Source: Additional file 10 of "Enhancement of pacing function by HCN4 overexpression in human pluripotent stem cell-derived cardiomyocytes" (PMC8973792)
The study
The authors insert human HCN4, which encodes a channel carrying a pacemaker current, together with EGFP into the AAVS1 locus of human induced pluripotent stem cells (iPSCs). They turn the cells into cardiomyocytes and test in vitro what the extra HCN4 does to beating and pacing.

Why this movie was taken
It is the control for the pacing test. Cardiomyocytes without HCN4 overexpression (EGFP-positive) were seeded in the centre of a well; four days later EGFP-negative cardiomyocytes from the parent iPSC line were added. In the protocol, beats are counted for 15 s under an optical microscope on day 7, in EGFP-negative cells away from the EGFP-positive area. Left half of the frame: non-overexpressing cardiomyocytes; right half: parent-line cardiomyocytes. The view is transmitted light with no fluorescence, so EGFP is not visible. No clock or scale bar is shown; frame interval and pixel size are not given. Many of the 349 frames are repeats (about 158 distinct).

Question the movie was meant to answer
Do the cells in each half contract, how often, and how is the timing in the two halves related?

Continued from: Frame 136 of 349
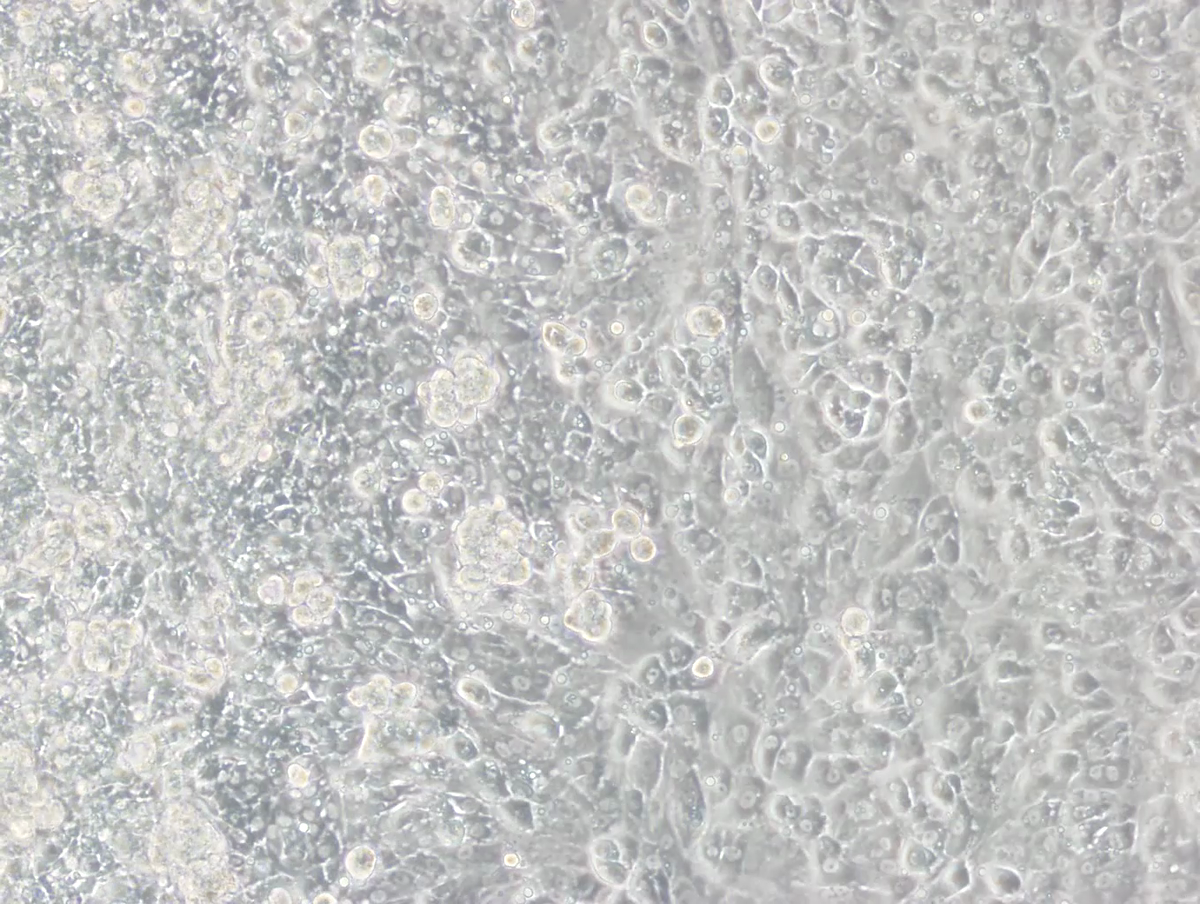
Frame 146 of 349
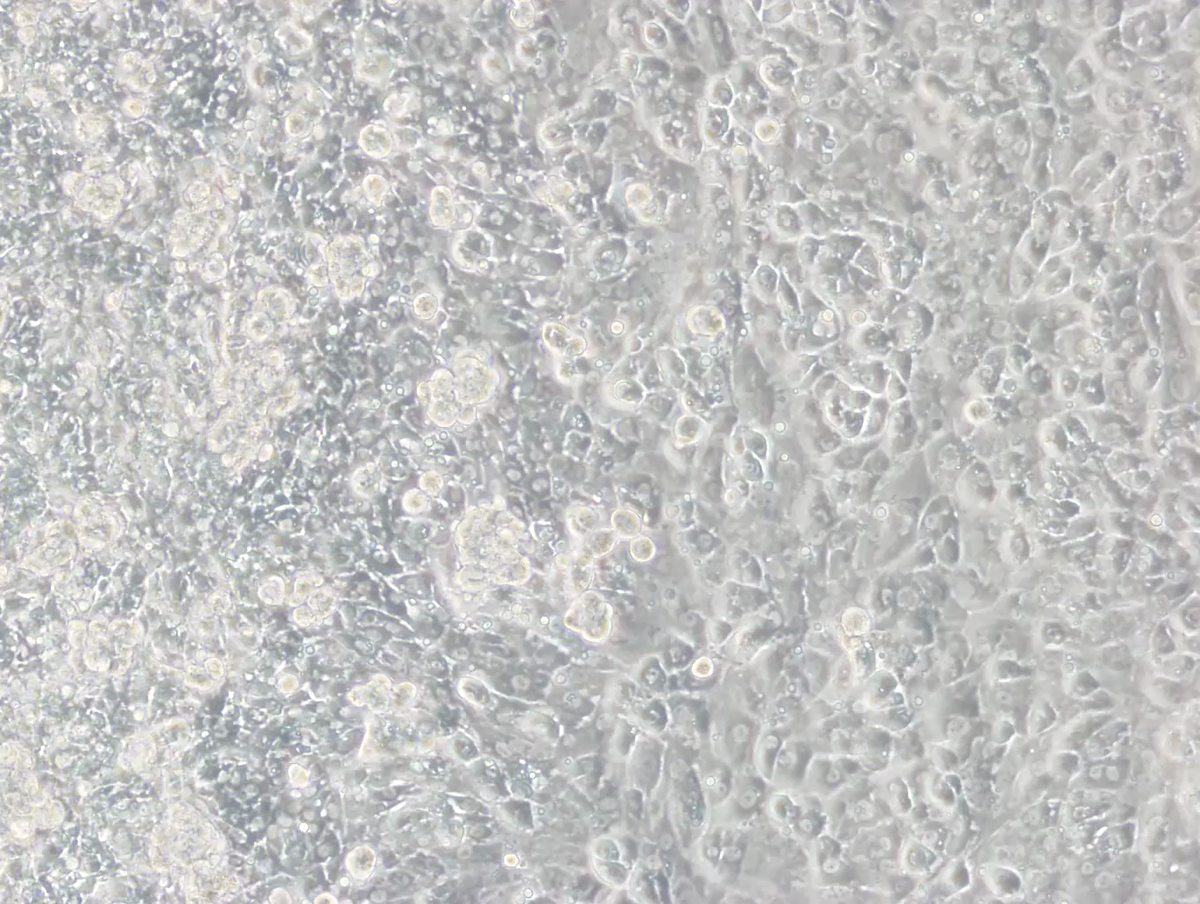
Both populations stay shortened. The dense EGFP-seeded side keeps its converged position, with a slight further shift of deeper clusters toward the boundary by frame 142, and there is no recoil. The parent-line borders and nuclei also remain displaced, over about as much of the monolayer as at the onset or slightly more. Both layers are therefore near peak contraction together, with calcium presumably still raised and cross-bridges attached.

Repeated frames make this stretch very brief, so it gives no duration. It does show that the parent-line twitch is not just a passing tug at the boundary: cells far from the dense side hold their shortening alongside it. This strengthens the case for a shared beat, while leaving open whether excitation crosses the boundary or reaches both halves from elsewhere in the well.

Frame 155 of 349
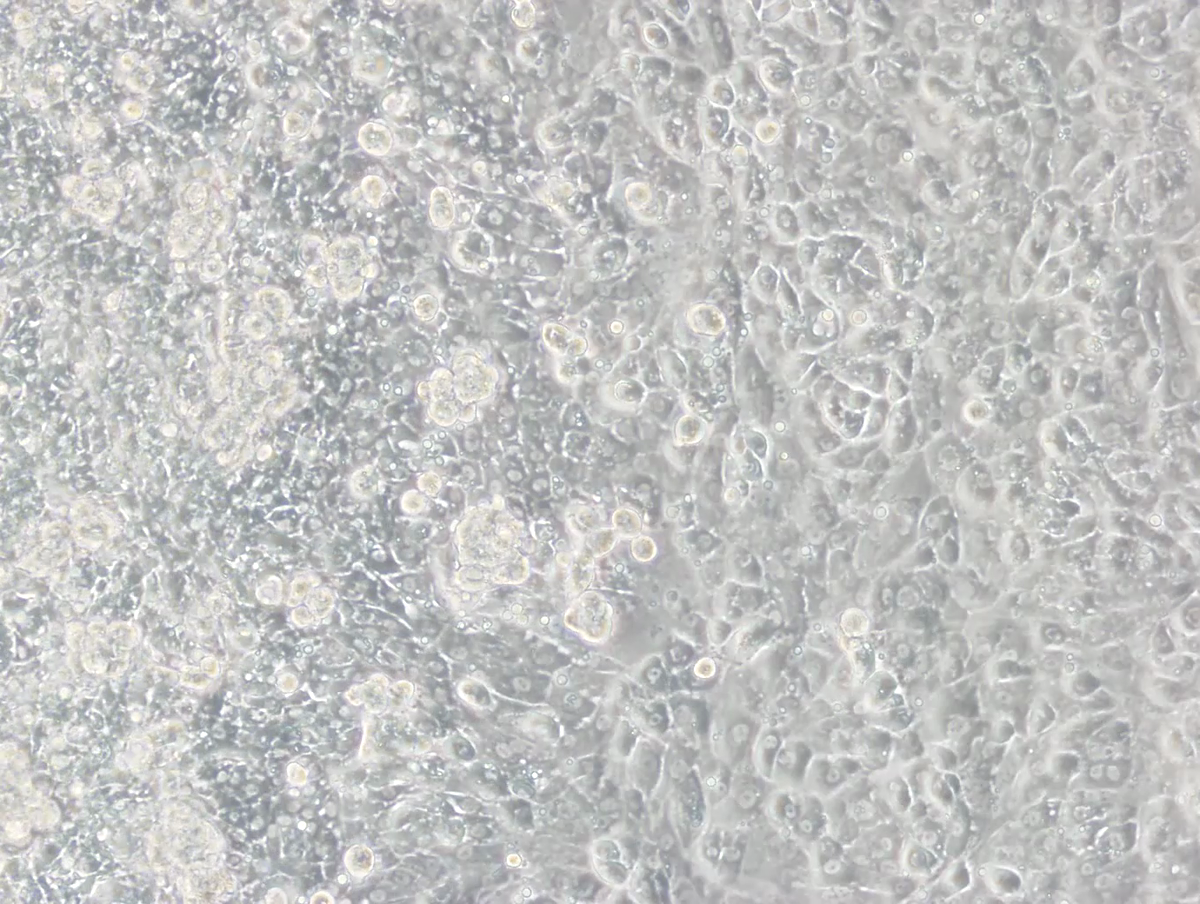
Both populations relax, the parent-line cells first. By frame 149 their borders and nuclei have returned a good part of the way to rest, while clusters at the inner margin of the dense EGFP-seeded side are pulled away from the boundary toward an interior that is still shortened. By frame 155 the parent-line monolayer and the cells next to the boundary are almost back in place, and the margin clusters have swung back toward the boundary. Deeper in the dense side, relaxation is only partly complete.

The sequence repeats that of the first beat: convergence on the inner margin, then a pull toward the interior as the monolayer and margin let go, then recoil. So the late pull at the margin is probably a regular part of relaxation, caused by unequal timing, rather than a separate contraction. Both halves have now beaten twice, one for one.

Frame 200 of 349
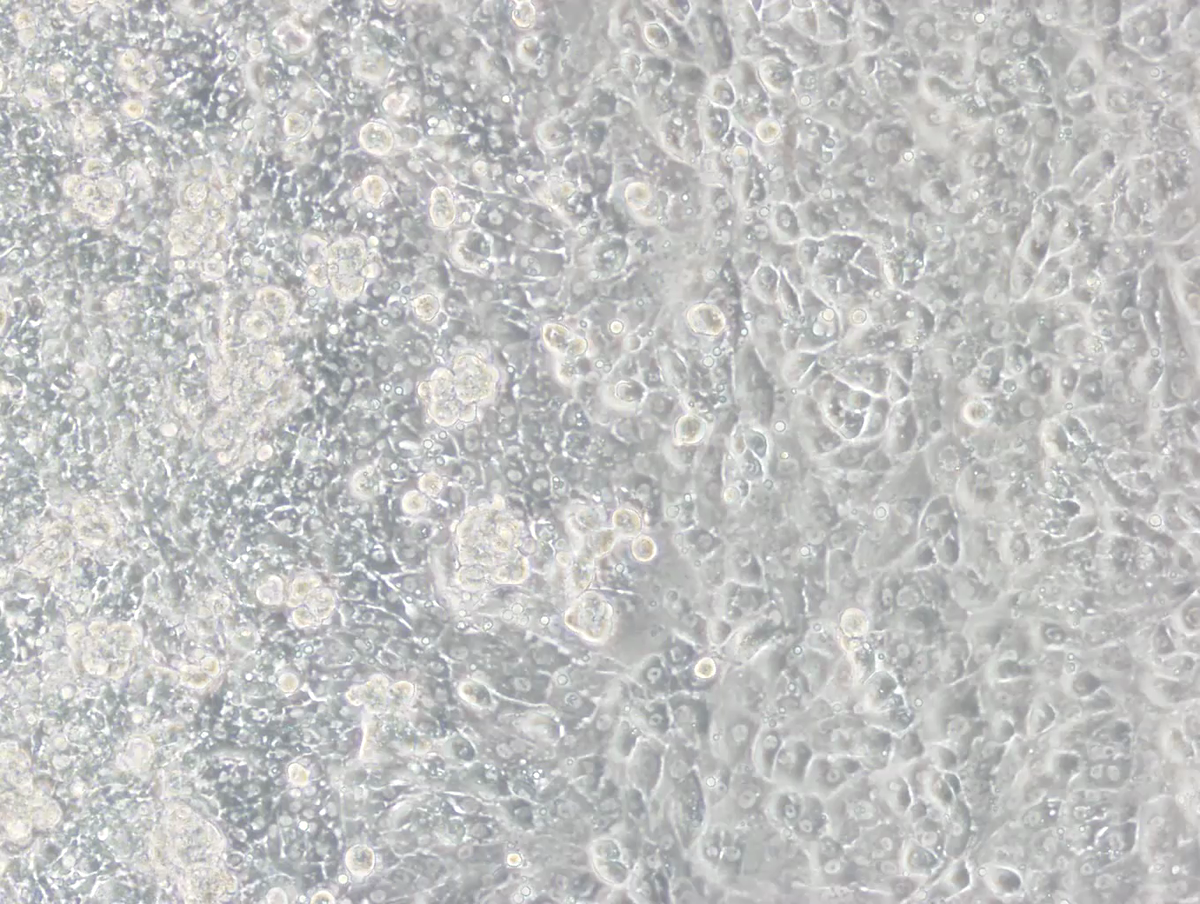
The dense EGFP-seeded side first finishes relaxing, its deeper clusters returning almost fully by about frame 162, and both populations then rest. The remaining displacement fades over the next few images, and from there clusters, borders and nuclei hold the places they had before the second beat. With calcium low and cross-bridges detached, the membrane could be drifting toward threshold on native pacemaker currents, but neither voltage nor calcium is visible.

This is the second quiet stretch to follow a complete beat, and it too occupies more frames than the contraction did, a pattern that fits slow spontaneous beating with a long diastole. The parent-line cells fire no extra beats during it. If they had a faster rhythm of their own, they should have twitched here; they either follow the dense side, share a driver with it, or happen to run at the same slow rate.

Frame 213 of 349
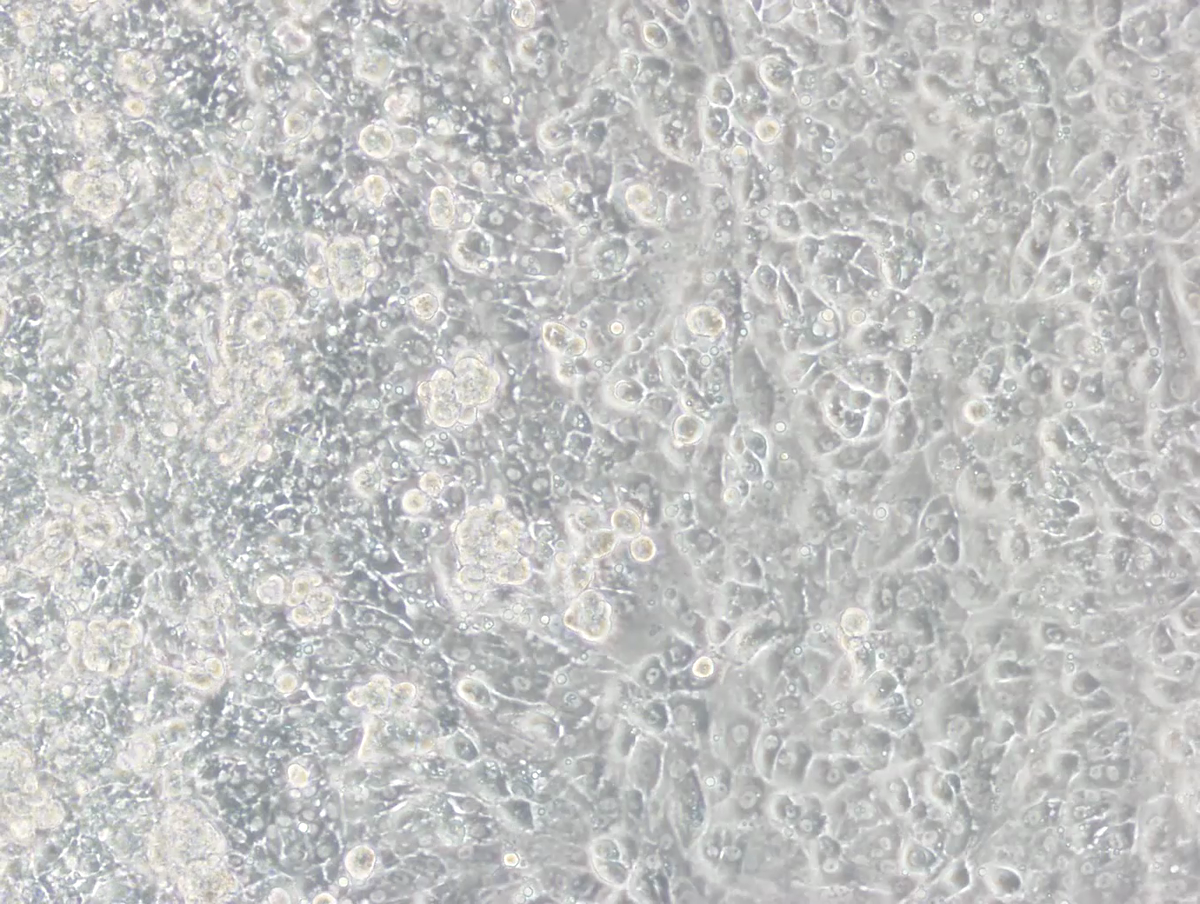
A third beat begins, again on the dense EGFP-seeded side. At frame 206 only its deepest part moves, slightly, while the margin and the parent-line cells are at rest; by frame 213 both halves have shortened, with more than half of the parent-line area displaced. Deeper clusters move toward the boundary and cells at the inner margin toward them, as calcium-activated myofilaments shorten the layer, and the parent-line borders and nuclei make the same local shifts as before.

The faint early movement deep in the dense side extends the order seen in the second beat and suggests that activation reaches the field from that side. The onsets are about 75 to 77 frames apart, so the rhythm is regular so far, and each dense-side beat has had a parent-line partner within about one distinct image. That is what coupling through the boundary would give, although movement does not report the electrical order.

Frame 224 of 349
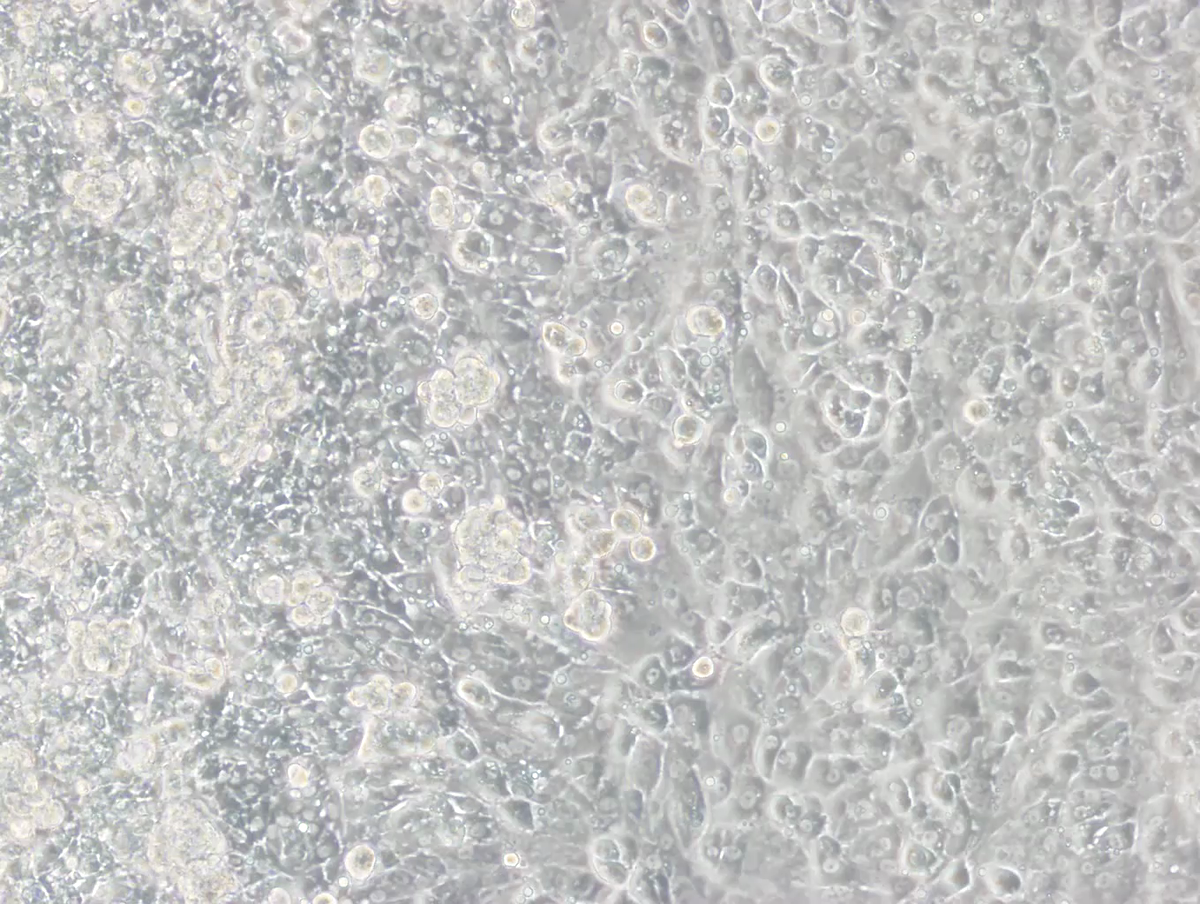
Both populations remain shortened. The dense EGFP-seeded side keeps its converged position and the parent-line borders and nuclei stay displaced, so the third beat is still in its contracted phase in both halves, with calcium presumably raised and cross-bridges attached.

The frames here are almost all repeats of one image, so the hold says nothing about how long the contraction lasts, and the lack of recoil is no reason to doubt the onset. Nothing new can be said about which side leads.

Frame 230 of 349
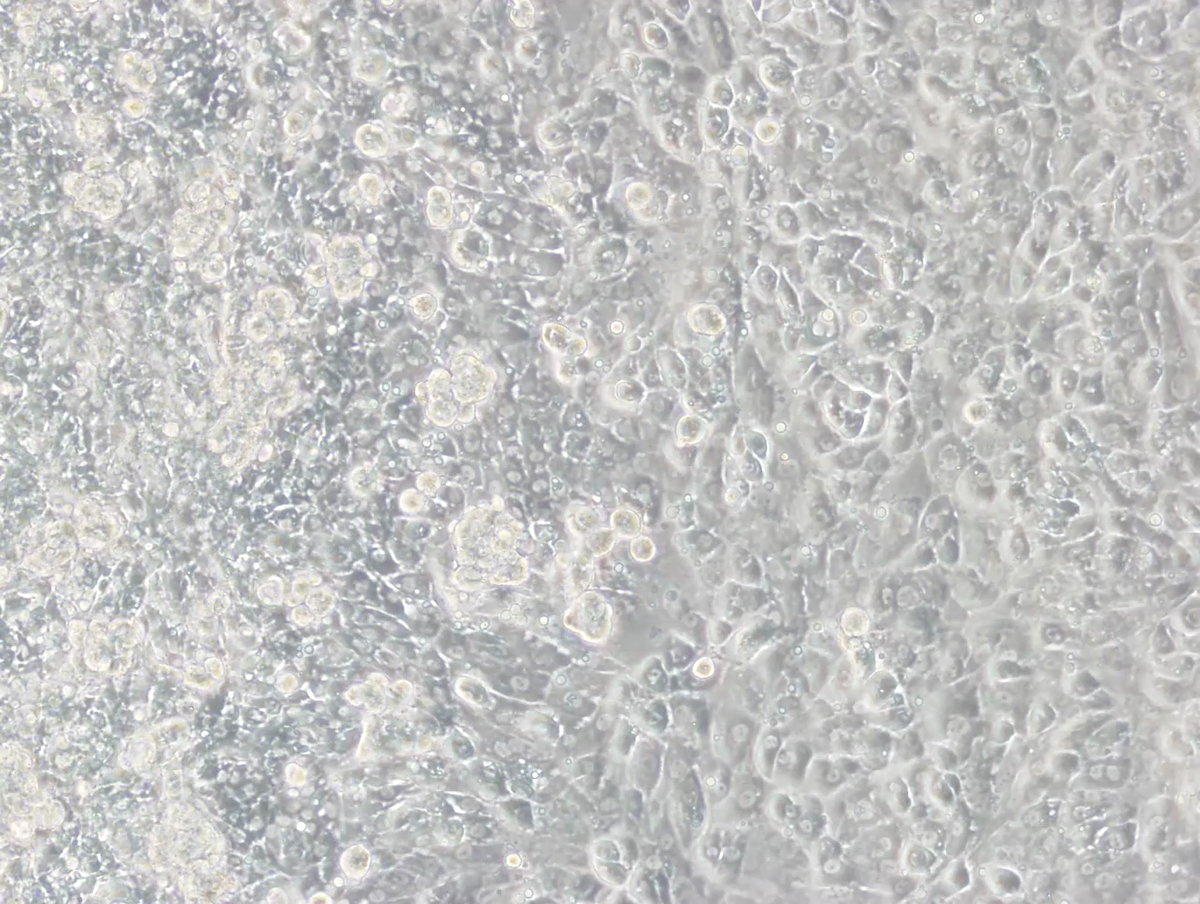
The contraction peaks in both populations and then begins to release. At frame 226 the parent-line cells reach their fullest shortening of this beat, with about three quarters of their area displaced, while the dense EGFP-seeded side is fully contracted. One image later, and still at frame 230, the parent-line borders and nuclei have partly returned. Clusters and rounded cells along the inner margin of the dense side are now pulled away from the boundary in one quick step, while deeper clusters stay displaced toward it.

The two groups converge on the layer between them, so the interior is still shortening as the margin and monolayer give way. The same reversal at the margin came late in both earlier beats, which supports unequal relaxation rather than a fresh twitch. This is still the third beat, and it is shared by the two halves.

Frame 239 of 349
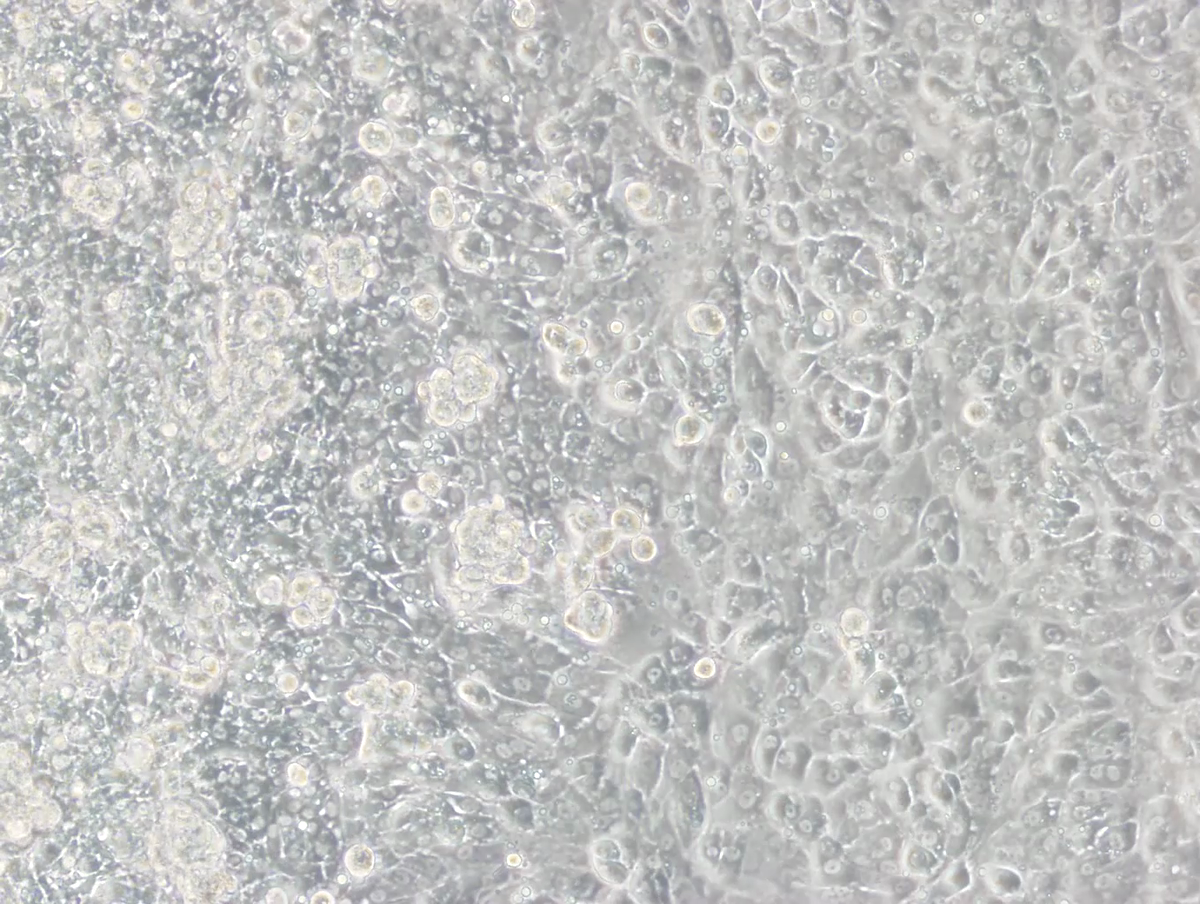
Both populations relax, which completes the third beat. By frame 232 the parent-line cells are nearly back at rest, and cells at the inner margin of the dense EGFP-seeded side have swung partly back toward the boundary. The deeper clusters move the opposite way, so the layer between them lengthens as calcium is cleared and cross-bridges detach. The dense side as a whole is then left displaced away from the boundary, until in a further step by frame 239 it too returns almost to its resting place.

Relaxation thus runs from the parent-line side into the dense interior, the reverse of the order in which movement began. The deepest cells both start first and let go last, so they stay contracted longest. Three dense-side beats have now each had a parent-line partner, which makes chance agreement between two independent rhythms unlikely.

